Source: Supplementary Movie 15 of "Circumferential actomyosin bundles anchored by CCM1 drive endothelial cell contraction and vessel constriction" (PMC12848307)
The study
The authors image cortical actin in endothelial cells of intersegmental vessels (ISVs, small trunk vessels) in living zebrafish embryos, and ask how its organisation relates to cell shape and vessel diameter. They sort cortical actin into circumferential, mesh and longitudinal patterns.

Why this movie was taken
It is one of three example laser cuts, one per actin pattern; this one targets longitudinal actin in a venous ISV (vISV) at 2 days post fertilisation. Endothelial F-actin is labelled, most likely with EGFP-UCHD (the reporter line is not restated for this experiment); the greyscale appears inverted, so darker means more signal. Single panel. The red line in the first frame marks the cut site. A single 920 nm pulse (80% power) was applied to a hand-drawn box of about 0.3 × 6 µm at the 5th of 50 frames. The printed clock runs from 0 to 17.535 s, about 0.36 s per frame (methods say 250–300 ms). Scale bar 5 µm.

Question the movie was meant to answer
How does the cortical actin network respond to a local cut, and what does this suggest about the tension it carries?

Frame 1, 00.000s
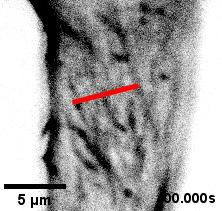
The endothelial cells of this venous ISV form the thin wall of a tube roughly 12 µm across, and beneath their membranes lies a cortex of actin filaments, crosslinkers and, as known from other cells, myosin II motors. This cortex resists the outward push of blood pressure and helps set cell shape. Filaments turn over within seconds to minutes, while motors can put bundles under tension and junctions pass that load to neighbouring cells. The F-actin reporter, probably EGFP-UCHD, binds filaments, so its signal shows where actin is assembled but not how hard it is pulled.

Here the cortex is still intact, since the pulse comes at the fifth frame, about 1.4 s in. Discrete actin bundles run along or obliquely to the vessel axis, separated by weaker cortex, which fits the longitudinal class. The much thicker, continuous band along one flank is probably junctional actin, or the wall seen edge-on.

The planned cut crosses these bundles nearly at right angles, so it should sever them and release tension along their length. If they are prestressed, their ends should recoil within a second or so, faster if tension is high or drag is low. Signal loss without displacement could mean low tension, strong anchoring or simple bleaching.

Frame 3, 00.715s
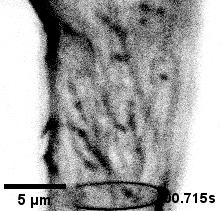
The cortex is still in its pre-cut steady state, with the pulse due about 0.7 s from now. With the cut marker gone, several thin longitudinal to oblique bundles can be seen running through the target site, so the laser will hit assembled actin and not only the weak cortex between bundles. These bundles, the thick oblique one below them and the flank band hold their positions to within frame-to-frame noise over 0.7 s.

This stillness does not show that tension is absent. Motor pull, blood pressure and anchorage to membrane and junctions could balance, leaving loaded bundles at rest. It does give a quiet baseline, so a clear displacement after the pulse could be attributed to the cut.

A closed oval about 9 µm wide spans the lumen away from the cut site in this frame only, while the actin spot beneath it stays put. Its outline carries reporter-like signal and its width is near that of a zebrafish red cell (about 10 by 7 µm; PMC10721208), so a blood cell passing through the lumen is the likely source. I would not read it as an actin ring built by the wall.

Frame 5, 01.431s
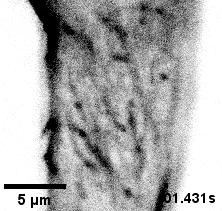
The cortex is still holding together at the nominal pulse frame: no gap has opened across the thin longitudinal bundles at the target, and no bundle ends have pulled apart. These bundles, the thick oblique one beyond them and the junction-like flank band keep their positions and angles. Some thin bundles look slightly fainter and more broken, but the whole wall has dimmed by about 8% since 0.357 s, before any cut, so I would put this down to bleaching by imaging and flicker, not to severing.

This frame was probably recorded before the pulse, or the pulse has had no time to act. Until filaments are visibly cut, the lack of movement says nothing about tension, and it extends the quiet baseline to about 1.4 s. Prestressed bundles should start to retract within the next frame or two.

At 1.073 s part of a fainter outline lies where the oval was, and by 1.431 s it too has gone while the actin spot there stayed put. That fits a blood cell or cells leaving this stretch of lumen, with the wall unchanged.

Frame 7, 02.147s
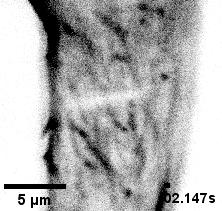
The pulse has taken effect: by 1.789 s the cortex has lost its F-actin signal in a strip crossing the thin longitudinal bundles, and an actin spot lying in its path has vanished. The bundles now stop at the strip's edges, as expected if they were severed, although bleaching of the reporter on intact filaments would look similar.

The strip is roughly 1 µm across, wider than the 0.3 µm target. Laser spread could explain this, or a recoil finished within one frame, but bundle segments and actin spots on both sides keep their pre-cut positions. By 2.147 s the strip has not widened measurably, so any prestress along these bundles is probably low, or firm anchorage to membrane and surrounding cortex holds them.

The strip already looks slightly hazier, perhaps because unbleached reporter is diffusing in; no bundles have reformed. The flank band and vessel outline hold, so the damage remains local.

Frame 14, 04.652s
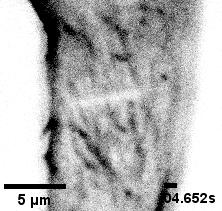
The cut cortex is beginning to part slowly, while its cleared strip refills only a little. Bundles and patches within about 2.5 µm of the cut have shifted away from it by roughly 0.1 µm on each side by 4.652 s, about 0.2 µm in all. The short actin bar farther off and the cortex beyond the end of the cut have hardly moved, so this is local opening, not a shift of the whole vessel. Opposite movement on the two sides is what slow viscoelastic recoil of lightly tensed bundles would give.

Over the same interval the strip narrows slightly, from about 1.2 to 1.05 µm at half depth, and its end beside the flank band becomes harder to see. Its core brightened a little in the first frame after the pulse and has been flat since. Unbleached reporter binding surviving filaments at the margins could explain this; fresh actin assembly could contribute, but these images cannot separate the two. No bundle has been rebuilt across the core, so severing remains possible there.

No fast snap was seen. Low axial tension, high drag or firm anchorage would all keep such a recoil small and slow.

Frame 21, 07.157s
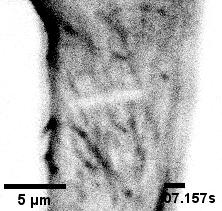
The cut cortex continues to open very slowly, and its refilling has nearly stopped. Bundles on the two sides are about 0.25 µm farther apart than before the pulse at 7.157 s, against about 0.2 µm at 4.652 s, so the movement is already slowing. The cleared strip stays about 1.1 µm wide, with only slight, uneven haze toward the flank band, and no bundle crosses its core. A small, decelerating separation fits weak axial tension relaxing against viscous drag and anchorage better than it fits no tension at all.

At 6.799 s a closed, flattened outline about 11 µm wide and 4 µm tall spans most of the vessel, its far side as an arc and its near side crossing the cut, and it is gone a frame later. A fainter outline appears at 5.010 s at the place of the earlier oval. The endothelial cortex is unlikely to build and dismantle such contours within 0.36 s, so they are probably blood cells passing through the lumen. Flow therefore probably continues while the cut wall changes only slightly.

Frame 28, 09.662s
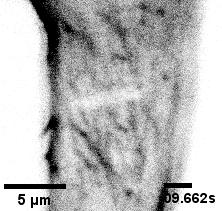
The cut cortex has almost stopped moving: between 7.157 and 9.662 s the bundles beside the strip stay about 0.25 µm farther apart than before the pulse. The cleared strip widens by no more than about 0.1 µm, its margins are only slightly blurred, and no bundle has been rebuilt across its core. A simple pool of freely diffusing reporter should have refilled so narrow a strip by now. The persistent deficit therefore suggests that binding sites on filaments were lost, or that bleached reporter is still bound there and exchanging slowly. This makes real filament damage somewhat more likely, without proving it.

A small separation that levels off, with no slow contractile closure, fits modest axial prestress that was released early and is now balanced by anchorage and drag.

At 9.304 s a curved band about 10 µm wide crosses the lumen beside the cut for one frame, probably another blood cell. The longitudinal bundle beyond the cut looks fainter and patchier, while a faint line near the opposite flank is clearer at times. Bleaching by imaging and filament turnover could contribute, and a small focus shift would look the same, so I would not call it a response to the cut.

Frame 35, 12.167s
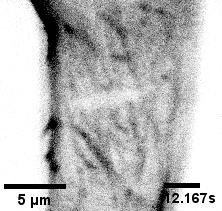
The cut cortex is still in its slow phase. Almost 11 s after the pulse, the cleared strip is about 1.2 µm wide and in the same position, and the haze in its core has not increased: the strip only looks less stark because the cortex around it is bleaching. No bundle has been rebuilt across it, and no dense actin rim has gathered along its edges, so I see no sign of an actomyosin ring closing the gap, as is known from wounds in larger cells. The stumps keep their slight extra separation of about 0.25 µm, while the short actin bar on one side has not moved, so further creep under sustained tension is not evident in this interval.

At 10.020 s a thin closed oval about 9 µm wide and 2 µm tall lies across the vessel away from the cut and is gone by the next frame. Its width matches the earlier outlines, which strengthens the blood-cell reading over rapid cortical assembly; its flattening may come from line scanning of a moving cell. Why such a cell would give signal here remains unclear.

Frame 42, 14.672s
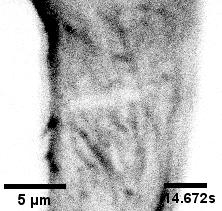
The cut cortex shows at most a slight further opening. From 12.167 to 14.672 s the strip keeps its angle and is about 1.3 µm wide at half depth, with no bundle crossing it. Bundles on either side are now perhaps 0.35 µm farther apart than before the pulse, about 0.1 µm more than at 12.167 s, a step close to the limit of what these dimming images can show. In other cells, recoil of a tensed cortex is usually well under way within seconds, so a large delayed release now seems unlikely; low axial tension, or anchorage and drag that hold most of it back, remain the best readings.

Because the cut runs across the vessel, its opening would mainly report tension along the axis. The cortex could still carry load around the circumference, where blood pressure generally stretches a tube wall more, without widening this strip. The result therefore cannot be extended to the cortex as a whole.

The thin bundles beyond the cut sharpen and fade around a general dimming of the wall, so I see no remodelling toward or away from the damage.

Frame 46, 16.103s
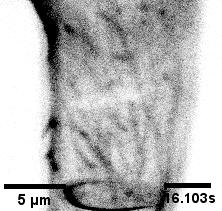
The cut wall stays mechanically quiet while what are probably circulating blood cells pass through the lumen. At 15.745 s a closed outline about 11 µm wide and 6 µm tall lies across the cut and hides most of it; by 16.103 s it is gone, and a flattened oval about 9 µm wide lies farther along the vessel, partly beyond the field. This may be one cell moving roughly 8 µm in 0.36 s, or two different cells. Line-by-line scanning would distort a moving cell, which could explain why outlines of similar width differ so much in height.

These contours are about the size of a zebrafish red cell (about 10 by 7 µm; PMC10721208), a better match than an endothelial ring built within one frame. Their signal could be the cell's own cortical actin, since endothelial promoters are known to be active in some blood cells.

The strip reappears at its former width, and the thick oblique bundle and severed-looking ends keep their places. The wall evidently tolerates these passages, though the load they impose is unknown.

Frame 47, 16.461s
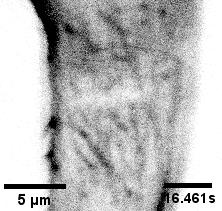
The cell that lay in the lumen has moved on and the endothelial cortex behind it is unchanged, which again separates the two. The closed oval is gone by 16.461 s, while the actin spot that lay inside its outline and the thick flank band beside it keep their places. A ring belonging to the wall would hardly disassemble in 0.36 s without disturbing neighbouring actin, so a passing blood cell remains the best reading.

On the other side of the cut, a second closed outline about 9 µm wide and 3 µm tall now spans the lumen, which makes the cortex there look darker and gives the faint transverse line at the end of an oblique bundle. A diffuse transverse band also lies on the near side of the cut. Both are probably blood cells and not new circumferential actin.

The cleared strip keeps its width about 15 s after the pulse, and the thick oblique bundle has not shifted measurably since the last frames. Neither further opening nor repair is under way, so low axial tension and firm anchorage remain unseparated.

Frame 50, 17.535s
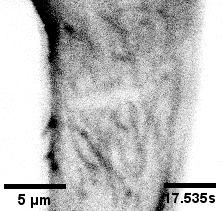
The cut cortex ends the recording locally damaged and only slightly opened, about 16 s after the pulse. The thin longitudinal bundles still stop at the cleared strip and no new bundle bridges it. Features within about 2.5 µm of the cut lie roughly 0.3 µm farther apart than before the pulse, most of this reached in the first 5 to 6 s, while the short actin bar farther away moved by less than 0.1 µm. The strip is now about 1.3 to 1.4 µm wide between blurred margins, though bleaching of the surrounding cortex makes that edge less certain.

The outline and band seen at 16.461 s are gone by 16.819 s; a short faint line nearer the opposite flank appears at 17.177 s and then vanishes. Such brief signals fit passing blood cells better than new circumferential actin.

Overall, these bundles probably carry a small net axial tension, released slowly against drag and anchorage. The cut in circumferential actin from the same study opens by about 0.5 µm within two frames and 0.9 µm by about 5 s, so the longitudinal response is clearly weaker; a mesh cut barely displaces. With one example of each and incomplete severing still possible here, this ranks the responses but does not measure tension.

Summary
In this vISV, the endothelial cortex is a thin layer of actin under the membrane. As known from other cells, crosslinkers, motors and anchors let it hold load against blood pressure. Before the pulse (0–1.431 s), thin longitudinal to oblique bundles, a thick oblique bundle and a junction-like flank band kept their positions. By 1.789 s the pulse had removed F-actin signal from a strip about 1.2 µm wide, so the thin bundles stopped at its edges, through severing, bleaching or both. The strip's core brightened slightly within one frame and then stayed flat; it narrowed to about 1.05 µm by 5 s and was 1.3–1.4 µm wide at the end. Cortex close to the cut moved apart slowly, by about 0.2 µm at 4.652 s and 0.3 µm at 17.535 s, with most of the movement over by 6 s. No bundle bridged the strip and no dense actin rim gathered. Closed outlines that each lasted a frame or two, from 0.715 s onward, were probably blood cells passing inside the wall. Reporter signal fell by about a third across the whole wall, including before the pulse, mainly from repeated imaging.

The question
The movie answers partly. The longitudinal cortex responded with local signal loss and a small, slow opening: comparing 1.431 s with 4.652, 7.157 and 14.672 s, features on the two sides shift in opposite directions, the shift fades with distance, and cortex beyond the end of the cut does not follow. The simplest reading is low but not zero tension along the vessel axis. Strong anchorage or drag could also hold the cut ends, a fast recoil within one 0.36 s frame could be hidden in the initial width, and bleaching without full severing would reduce the movement. Measured the same way in the study's matching examples, circumferential actin in an aISV opens by about 0.5 µm within two frames and 0.9 µm by about 5 s, while an aISV mesh cut shows almost no displacement. This suggests that circumferential bundles carry more tension, but it is one vessel each, and vessel type differs too. One transverse cut says little about circumferential tension in this vISV.

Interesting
First, the strip stayed depleted for about 16 s. Freely diffusing reporter should refill it sooner, and the mesh cut regained over half of the neighbouring signal within about 0.5 s, although it started less depleted. Filaments may have been lost, or bleached reporter may exchange slowly. I am confident of the persistence, not the cause. Low-power photobleaching of the same box, followed for minutes, would separate these, ideally with a second, spectrally distinct actin or membrane marker.

Second, closed outlines about 8–11 µm wide appeared in about a fifth of the frames and vanished within a frame or two, most clearly at 0.715, 6.799, 10.020 and 15.745–16.461 s. Their size suits zebrafish red cells, about 10 by 7 µm (PMC10721208), so they are probably blood cells carrying reporter; I am fairly sure. A red-cell marker, faster imaging, or briefly stopping the heart would test this and show whether their passage deforms the cortex.

Third, discrete actin spots and the short bar lost about 40–50% of their contrast during the recording, while the thick oblique bundle lost under 20%. Spots may turn over faster than bundles, but bleaching, focus drift or near-saturated display of the bundle could explain it; my confidence is low. Uncut controls at matched exposure, with and without an actin-stabilising drug, would help.

